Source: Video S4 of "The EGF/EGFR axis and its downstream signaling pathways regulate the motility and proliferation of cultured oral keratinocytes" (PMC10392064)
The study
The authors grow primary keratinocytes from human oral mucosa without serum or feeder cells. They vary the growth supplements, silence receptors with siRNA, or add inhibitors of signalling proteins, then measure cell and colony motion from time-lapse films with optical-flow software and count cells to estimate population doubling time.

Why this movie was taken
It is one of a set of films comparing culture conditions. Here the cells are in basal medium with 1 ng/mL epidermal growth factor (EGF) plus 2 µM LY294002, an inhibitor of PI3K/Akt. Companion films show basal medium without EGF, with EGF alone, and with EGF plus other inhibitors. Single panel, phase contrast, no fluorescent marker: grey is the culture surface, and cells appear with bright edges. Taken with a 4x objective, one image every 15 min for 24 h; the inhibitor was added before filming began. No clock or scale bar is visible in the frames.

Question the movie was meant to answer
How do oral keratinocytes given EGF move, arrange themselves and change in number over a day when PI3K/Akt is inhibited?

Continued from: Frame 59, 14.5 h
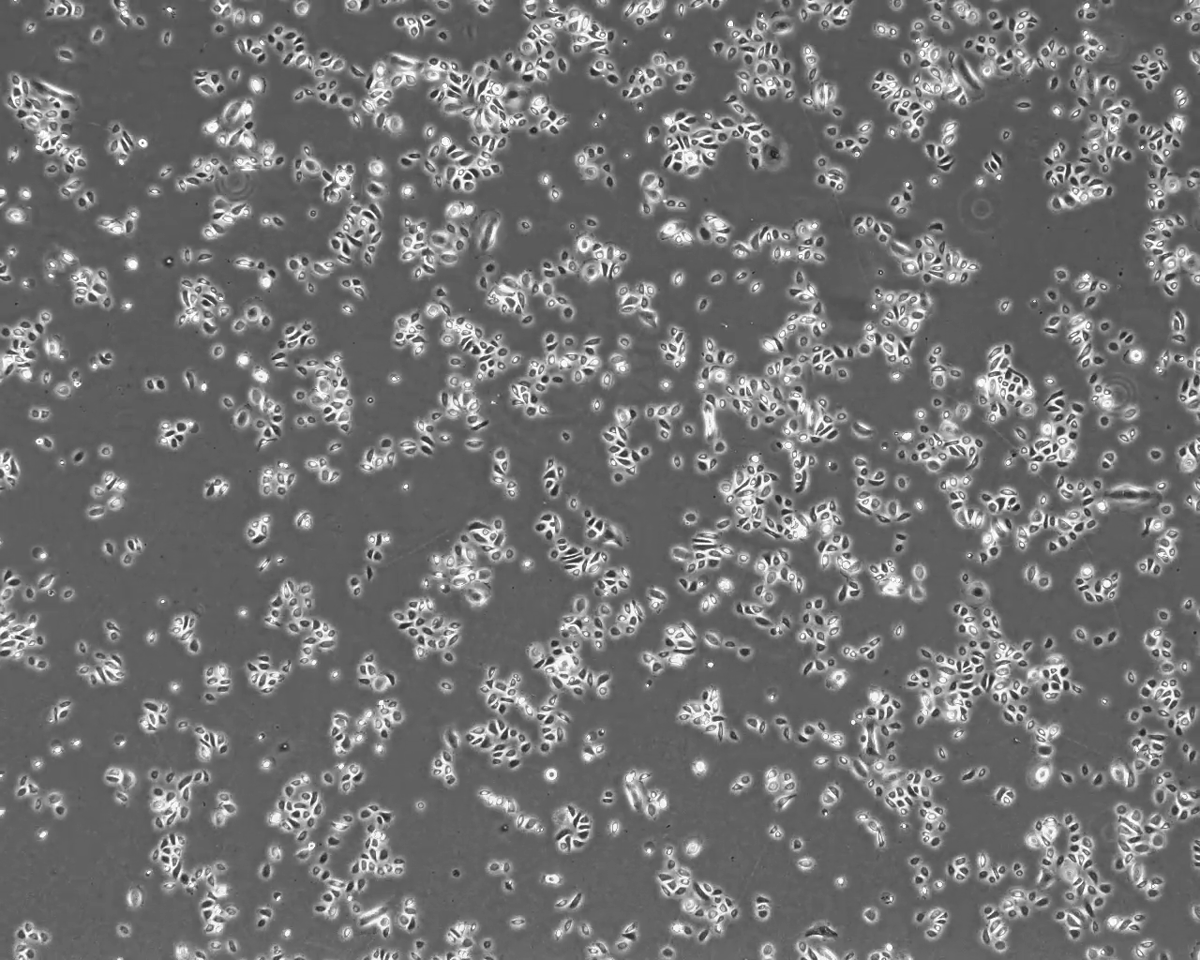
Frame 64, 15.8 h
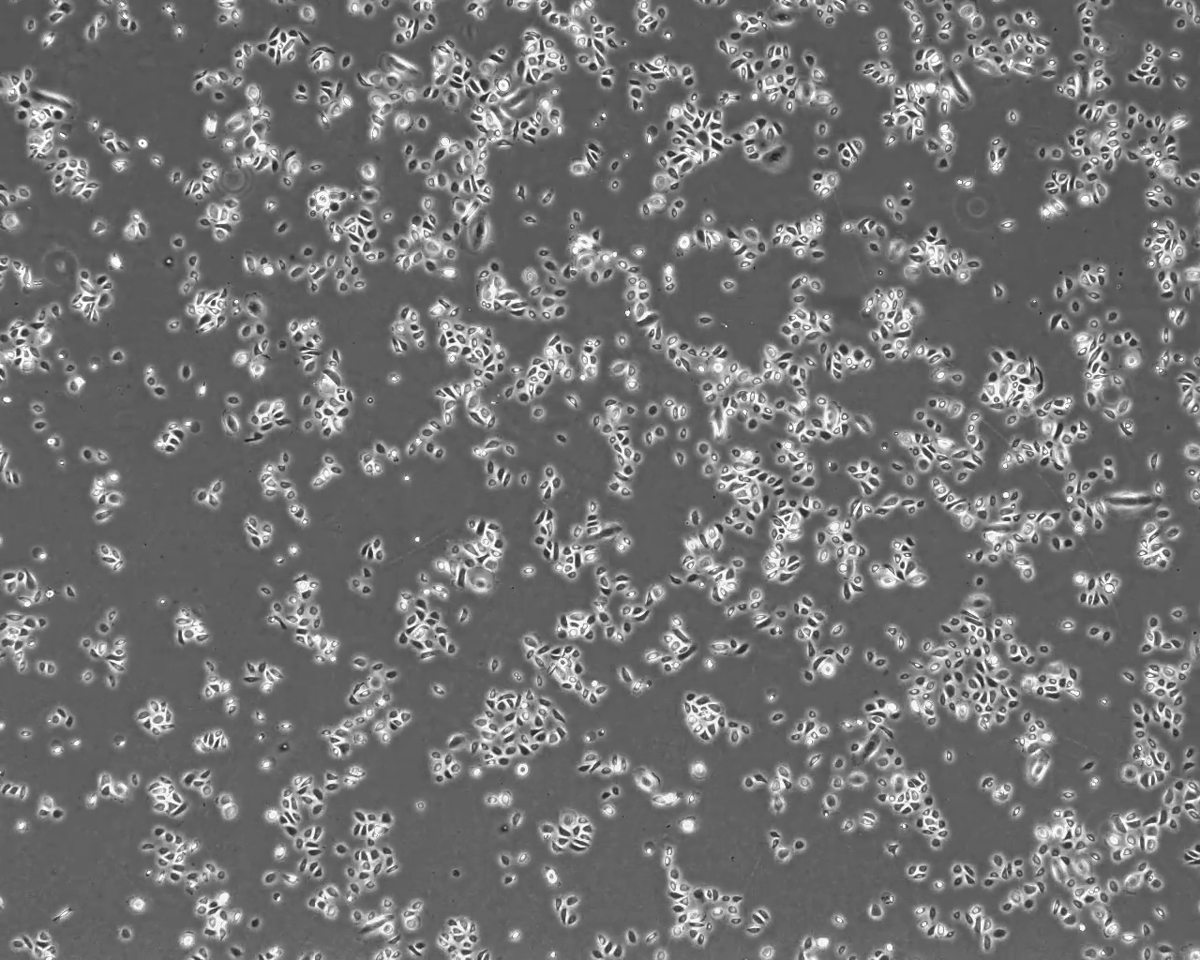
The keratinocytes are now joining on a larger scale, with several nearby groups combining while weaker links fail elsewhere. Below and left of centre, three loose groups draw together into one rounded island by about 15.2 h and hold to 15.8 h. In the lower right half, the branched island fills in between its arms and becomes a broad patch by 15.5 h, yet its cells stay separated by narrow gaps. Rounding could come from cells pulling inward or from edge cells crawling into the spaces, without tightly sealed junctions.

Above centre, a thin chain links an upper group to the big central island by 15.2 h and still spans the gap at 15.8 h, so even narrow links can last half an hour. The large spindle left of the formerly crowded island and the one near the right edge stay elongated almost in place.

These larger islands arise visibly by merging, so their size alone is not evidence of proliferation. Division is nevertheless direct: near the upper right edge, a round cell pinches at 15.2 h and is two by 15.5 h. Cells keep gathering under 2 µM LY294002, but local movement is about a fifth below its early level.

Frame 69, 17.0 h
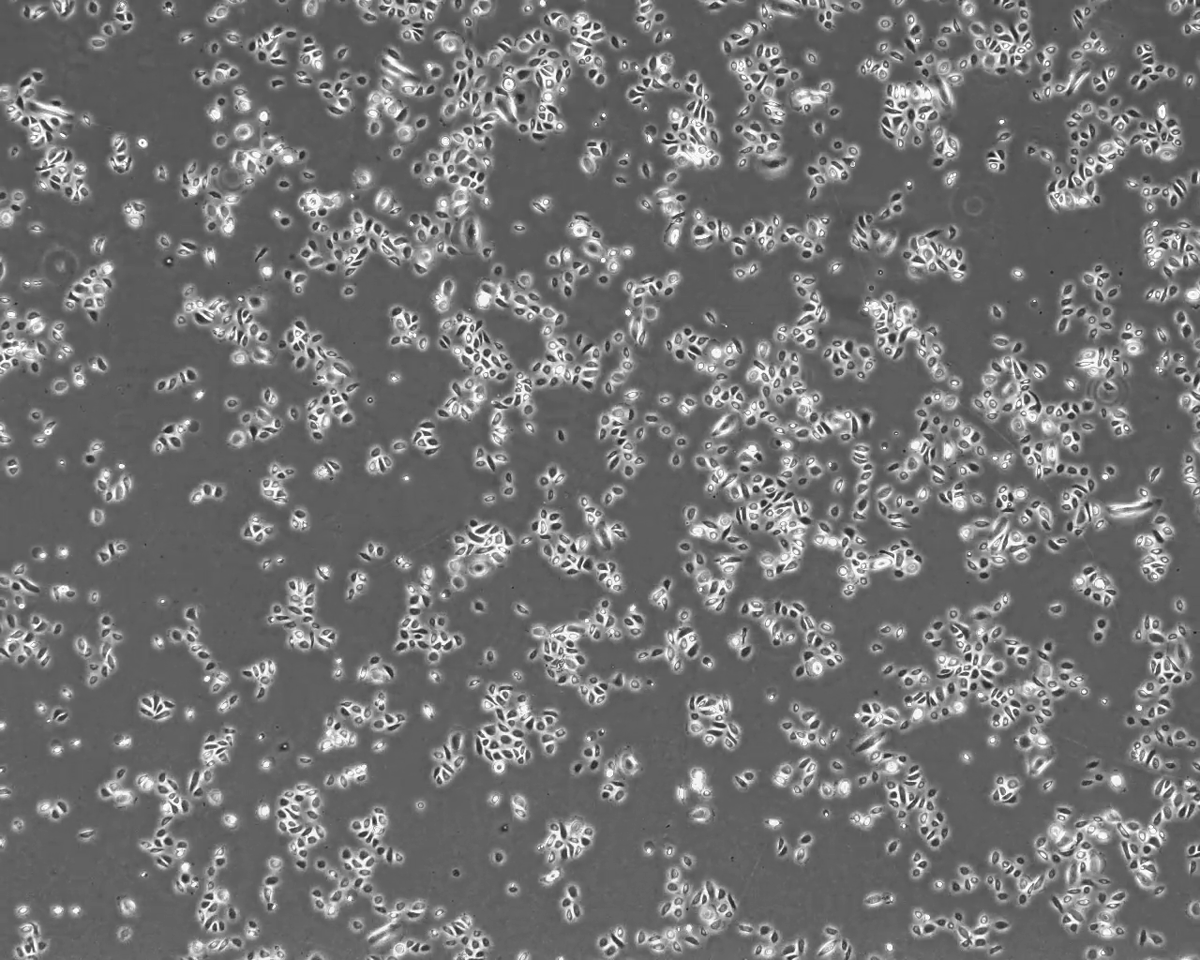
The keratinocytes now undo part of the gathering seen at 15.8 h, showing that merged islands are as reversible as small ones. The broad patch in the lower right half opens from about 16.2 h and draws back into a dense core with loose arms by 16.5 h, while the dense round island upper right of it spreads out and becomes an elongated network. The rounded island below and left of centre also opens gaps, and the thin chain above centre breaks, so its half-hour persistence did not reflect a stable junction.

Other cells assemble. Between the central network and the patch, two groups join into a short band by 16.5 h, and a file of side-by-side cells forms above it and lasts to 17.0 h. At the lower edge, an arm shortens into its cluster, probably by traction between neighbours or crawling inward.

The large spindle left of the formerly crowded island, steady for hours, broadens by 16.2 h and narrows again by 17.0 h. Under 2 µM LY294002, remodelling continues below its early pace; in the right half, a cell pinches at 16.0 h and is two by 16.2 h.

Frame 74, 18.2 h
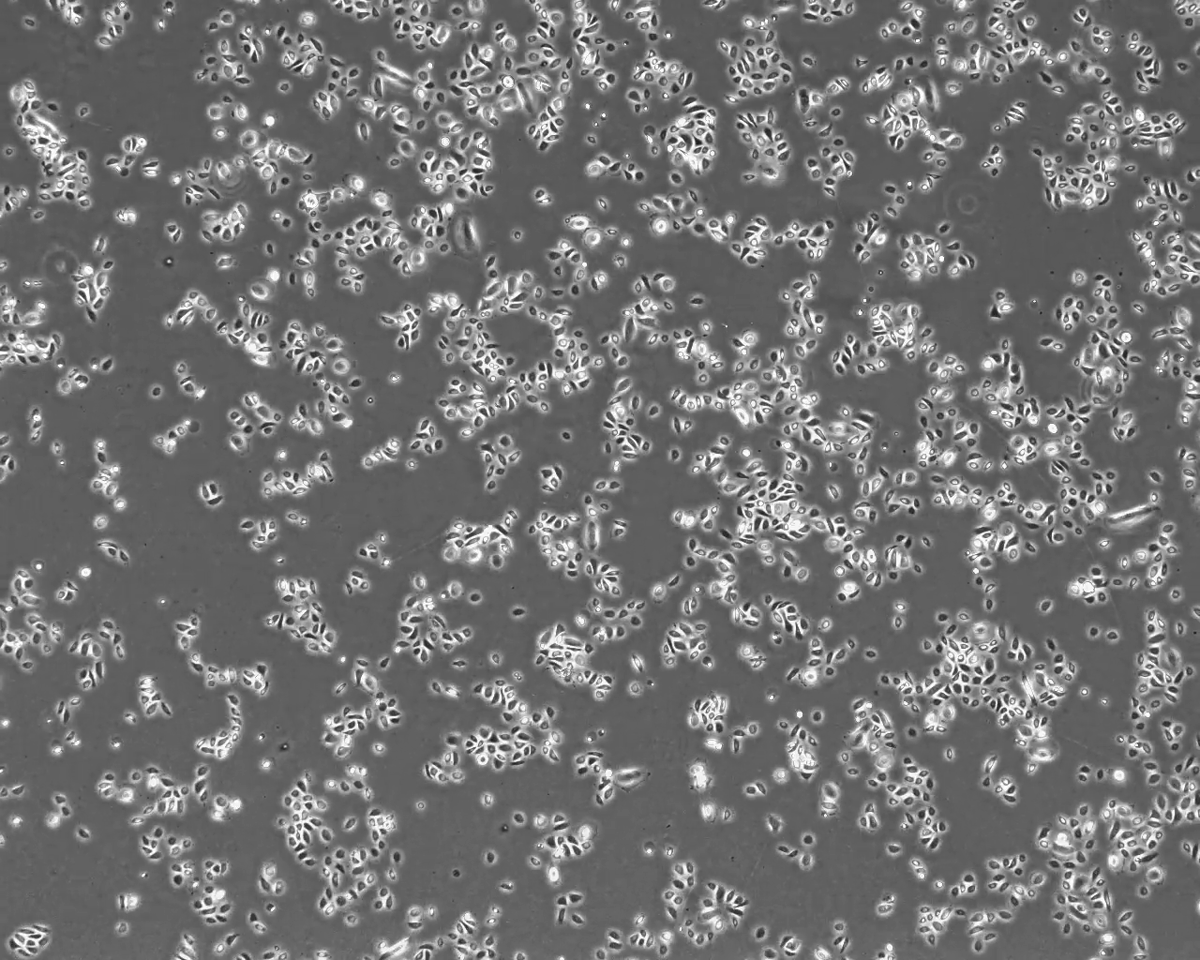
The keratinocytes link into open arrangements in some places while denser groups separate in others. Left of the big central network, curved strands join around bare surface by about 17.8 h, and this ring persists to 18.2 h without visibly closing. Low tension along the ring or outward pulling by its cells could keep the space open; a chance meeting of strands also fits. Near the lower left, two columns come together into a U-shaped group.

The central network instead draws into a compact lower core as a lane opens above it. The side-by-side file noted at 17.0 h is lost by about 17.5 h, so lateral alignment did not make a lasting contact, and the short band beneath thins and separates. Near the top, scattered cells gather into a rounded island by about 18.0 h.

A disc-like large cell below centre elongates into a broad spindle, so repolarisation remains possible under 2 µM LY294002. Near the right edge, a cell rounded at 17.0 h pinches at 17.2 h and is two by 17.5 h. The population is now roughly 25–40% larger than at the start, while local movement is about a quarter slower.

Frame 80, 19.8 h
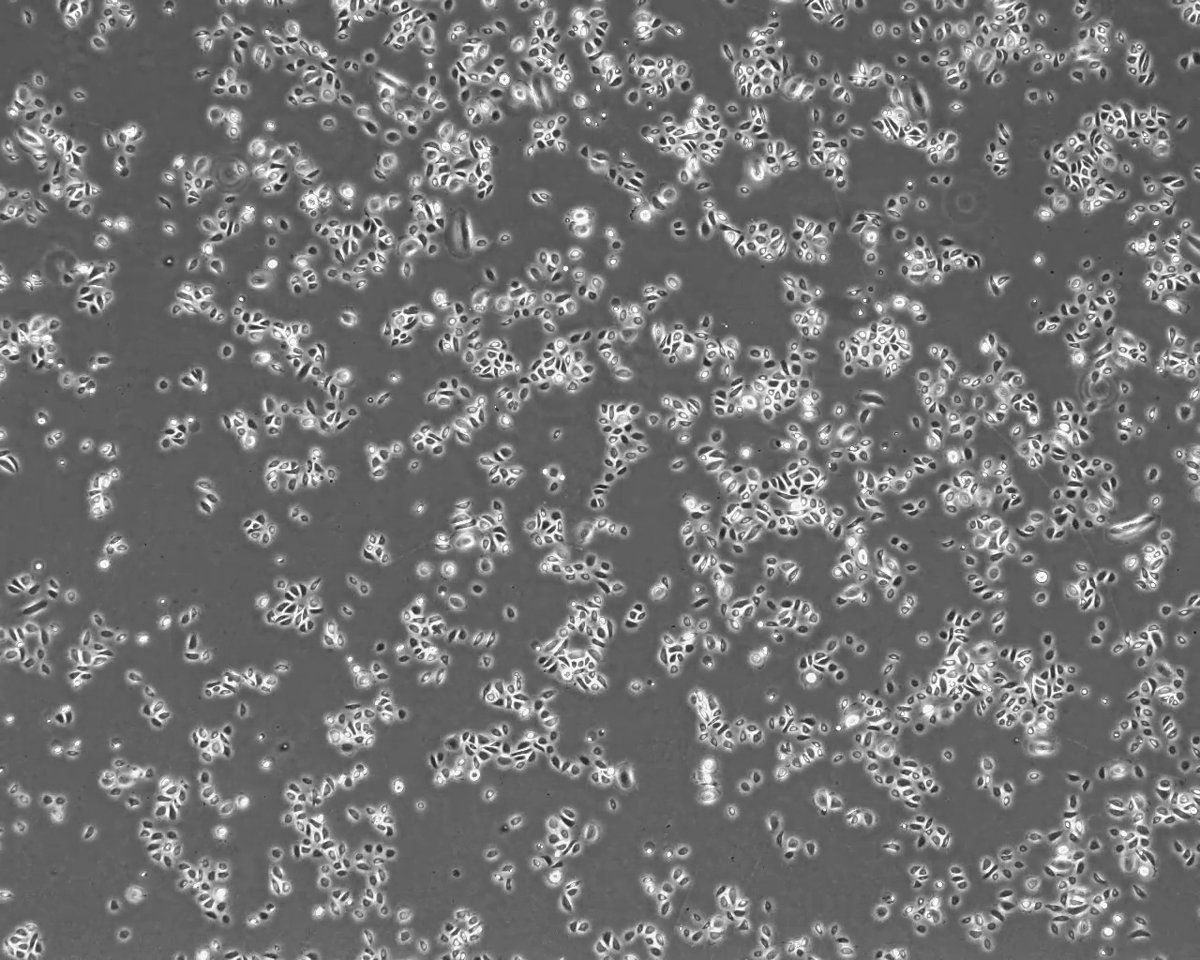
The keratinocytes dissolve one open arrangement while gathering elsewhere, so the ring noted at 18.2 h was another temporary network. Its links begin to part at about 18.8–19.0 h, and by 19.2 h the strands have drawn into separate compact clusters that still border the bare centre. Cells pulling toward their nearest neighbours could both compact the clusters and break the ring, without anyone crawling in to fill the gap. Right of it, a loose group rounds into a compact island by 19.5 h. Below centre, a dense cluster takes in cells above it and becomes a larger triangular island, again growing by merging. A short bright chain from the central core reaches toward neighbours at 19.0 h, then is lost by 19.5 h.

The large cell below centre that had become a spindle returns to a disc by 19.0 h, then narrows as a row of small cells reaches it, so its repolarisation was brief.

Between two islands at the right, a small cell rounds at 18.2 h, pinches at 18.5 h and is two daughters by 18.8 h. A larger round cell nearby leaves a cluster edge by 19.5 h without visibly dividing, which suggests weak attachment more than mitosis. Remodelling under 2 µM LY294002 persists, but slower than early on.

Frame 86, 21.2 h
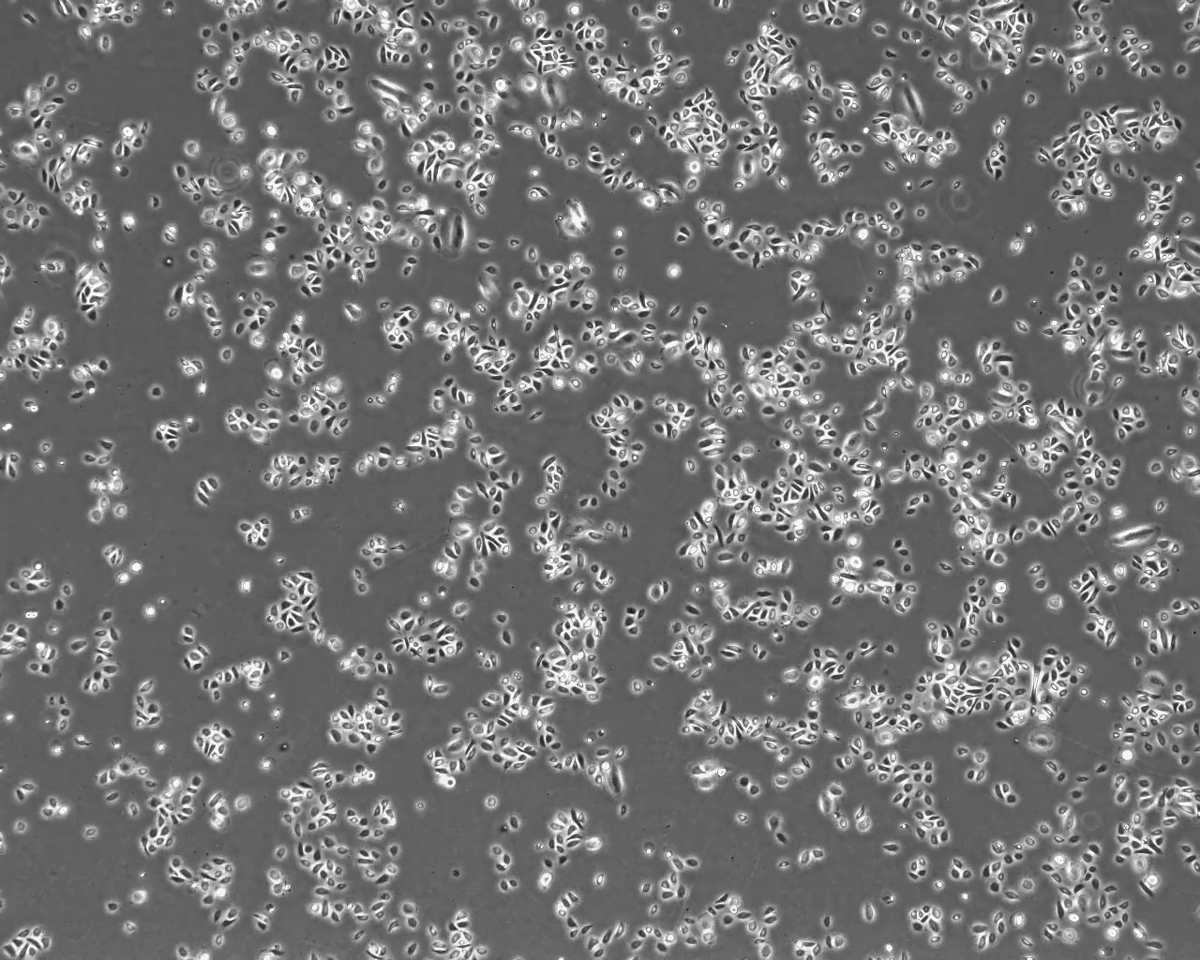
The keratinocytes assemble another open network while rearranging denser groups. In the upper right half, a compact island loosens from about 20.5 h and meets cells extending down from the group above; with a row on the upper side, they partly encircle bare surface by 21.0 h. As with the earlier ring, tension between linked cells or chance meeting of strands could produce this. Below it, two loose groups join into an oblique strand, while a column from the lower island nearly reaches them before thinning at its base by 21.2 h. Left of centre, a loose column instead rounds into an island by 20.5 h and holds.

The round, bright cell that left its cluster moves toward this lower column until about 20.2 h, then stays beside it for an hour, still undivided. Small cells in mitosis finish sooner: at the lower right, one rounded at 19.8 h pinches at 20.2 h and is two by 20.5 h. Weak attachment therefore fits the larger round cell better; it may have re-anchored or lodged there. The large cell below centre lengthens again into a narrow spindle, so polarity still returns under 2 µM LY294002.

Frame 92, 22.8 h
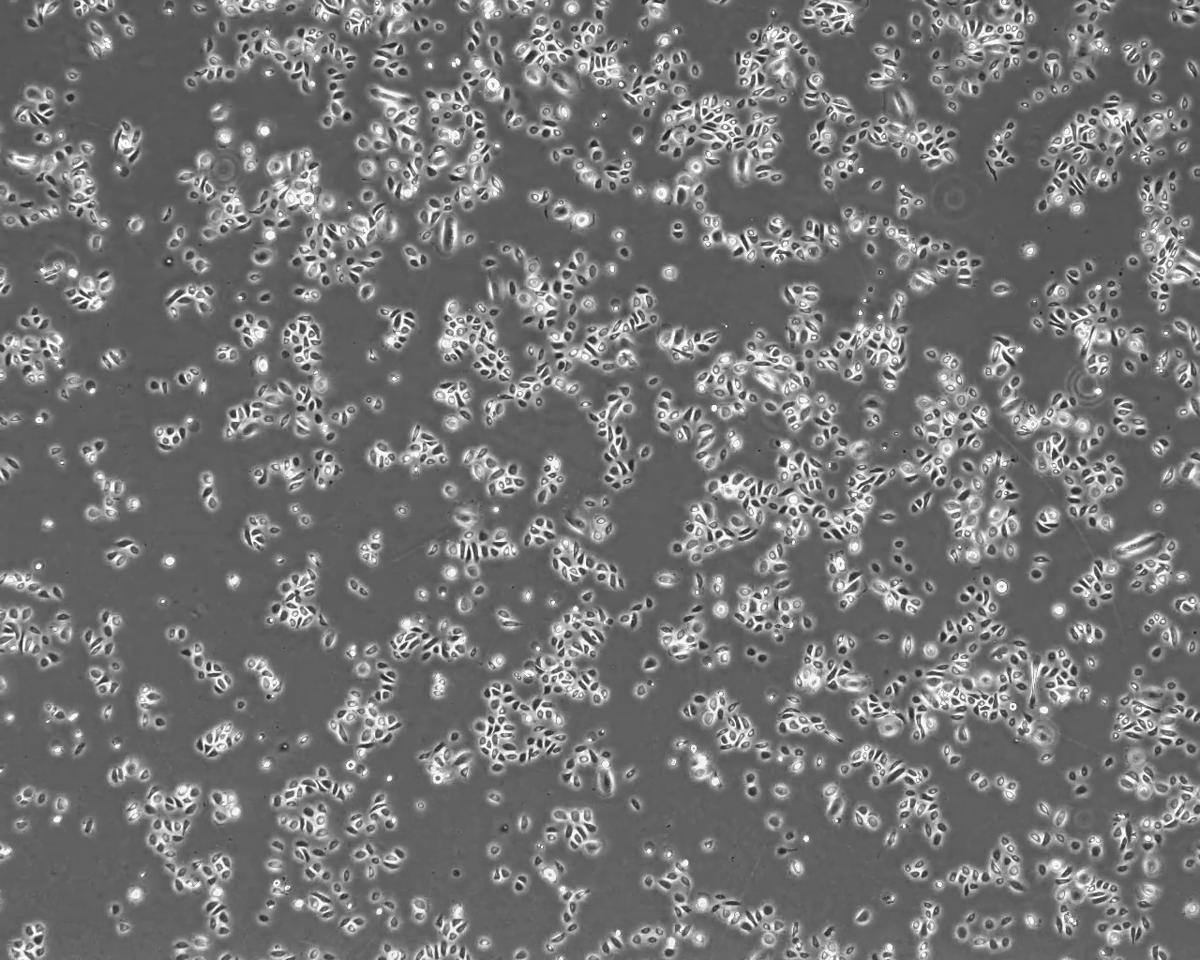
The keratinocytes undo the encircling network from 21.2 h while reshaping the groups beneath it, so that arrangement was temporary too. The column on its near side thins and parts by 22.8 h, leaving the upper row as an open strand. Left of it, the long band above centre breaks from the big island by about 22.0 h, leaving a compact cluster between. Below this break, two neighbouring groups part company: one draws out into a column by about 22.2 h, while the other moves over to the big island's edge. Cells probably pull hardest on the neighbours they still hold, so the narrowest links fail.

Left of that column, a loose group aligns into a file of side-by-side cells by 22.2 h. Above centre, an elongated bright cell or tight clump becomes rounder by 22.2 h; detachment, retraction or mitotic rounding could explain this, and no daughters are resolved there. Division is clear in the right half, where a cell round at 21.2 h pinches at 21.5 h and is two by 21.8 h.

Under 2 µM LY294002, remodelling continues, but local movement is now about a third below that of the first hours, in sparse and crowded areas alike.

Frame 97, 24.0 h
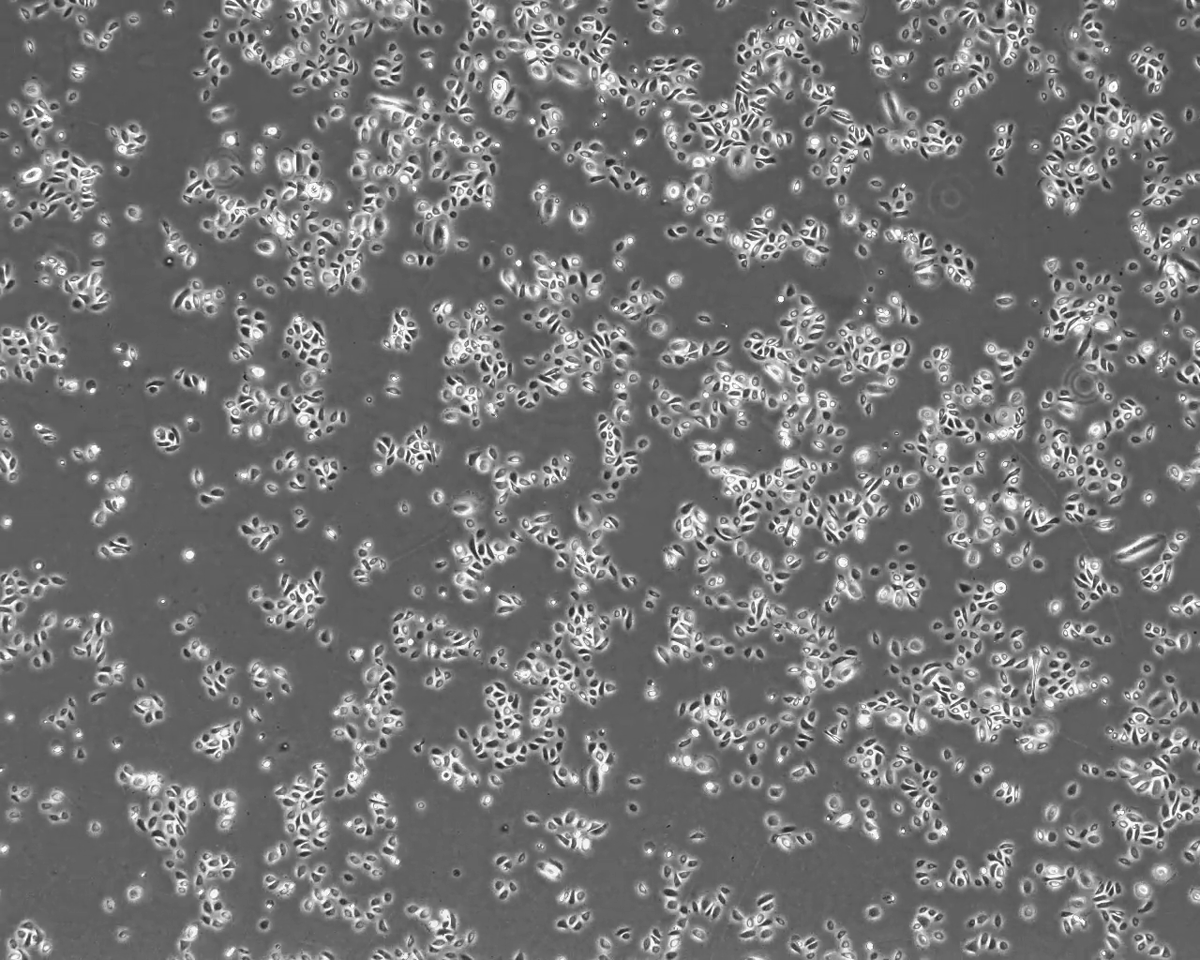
The keratinocytes end the film still exchanging partners. The open strand above the central network parts by about 23.5 h into compact groups, while the network's lower left end separates as its own cluster. Just right of it, the long, dense island opens into loose arcs. Beneath these, scattered cells round into a cluster by 23.8 h, and at lower left loose cells pack into a tighter island. Traction against weak adhesion still best explains both outcomes.

A round, bright cell beside the column above the lower island, probably the one followed earlier, stays there undivided, making mitosis still less likely. A smaller round cell in the lower right half does divide, pinching at 23.0 h with two daughters by 23.2 h. The single large spindle near the right edge remains elongated and shifts only slightly.

Over 24 h at 2 µM LY294002, these cells kept migrating, dividing and reshaping without settling into stable colonies or a shared front, so residual PI3K activity or other EGF-driven routes probably suffice for both. They ended with roughly 1.3–1.6 times as many cells but moving about a third more slowly than at the start, which fits gradual loss of PI3K-dependent support without proving it.

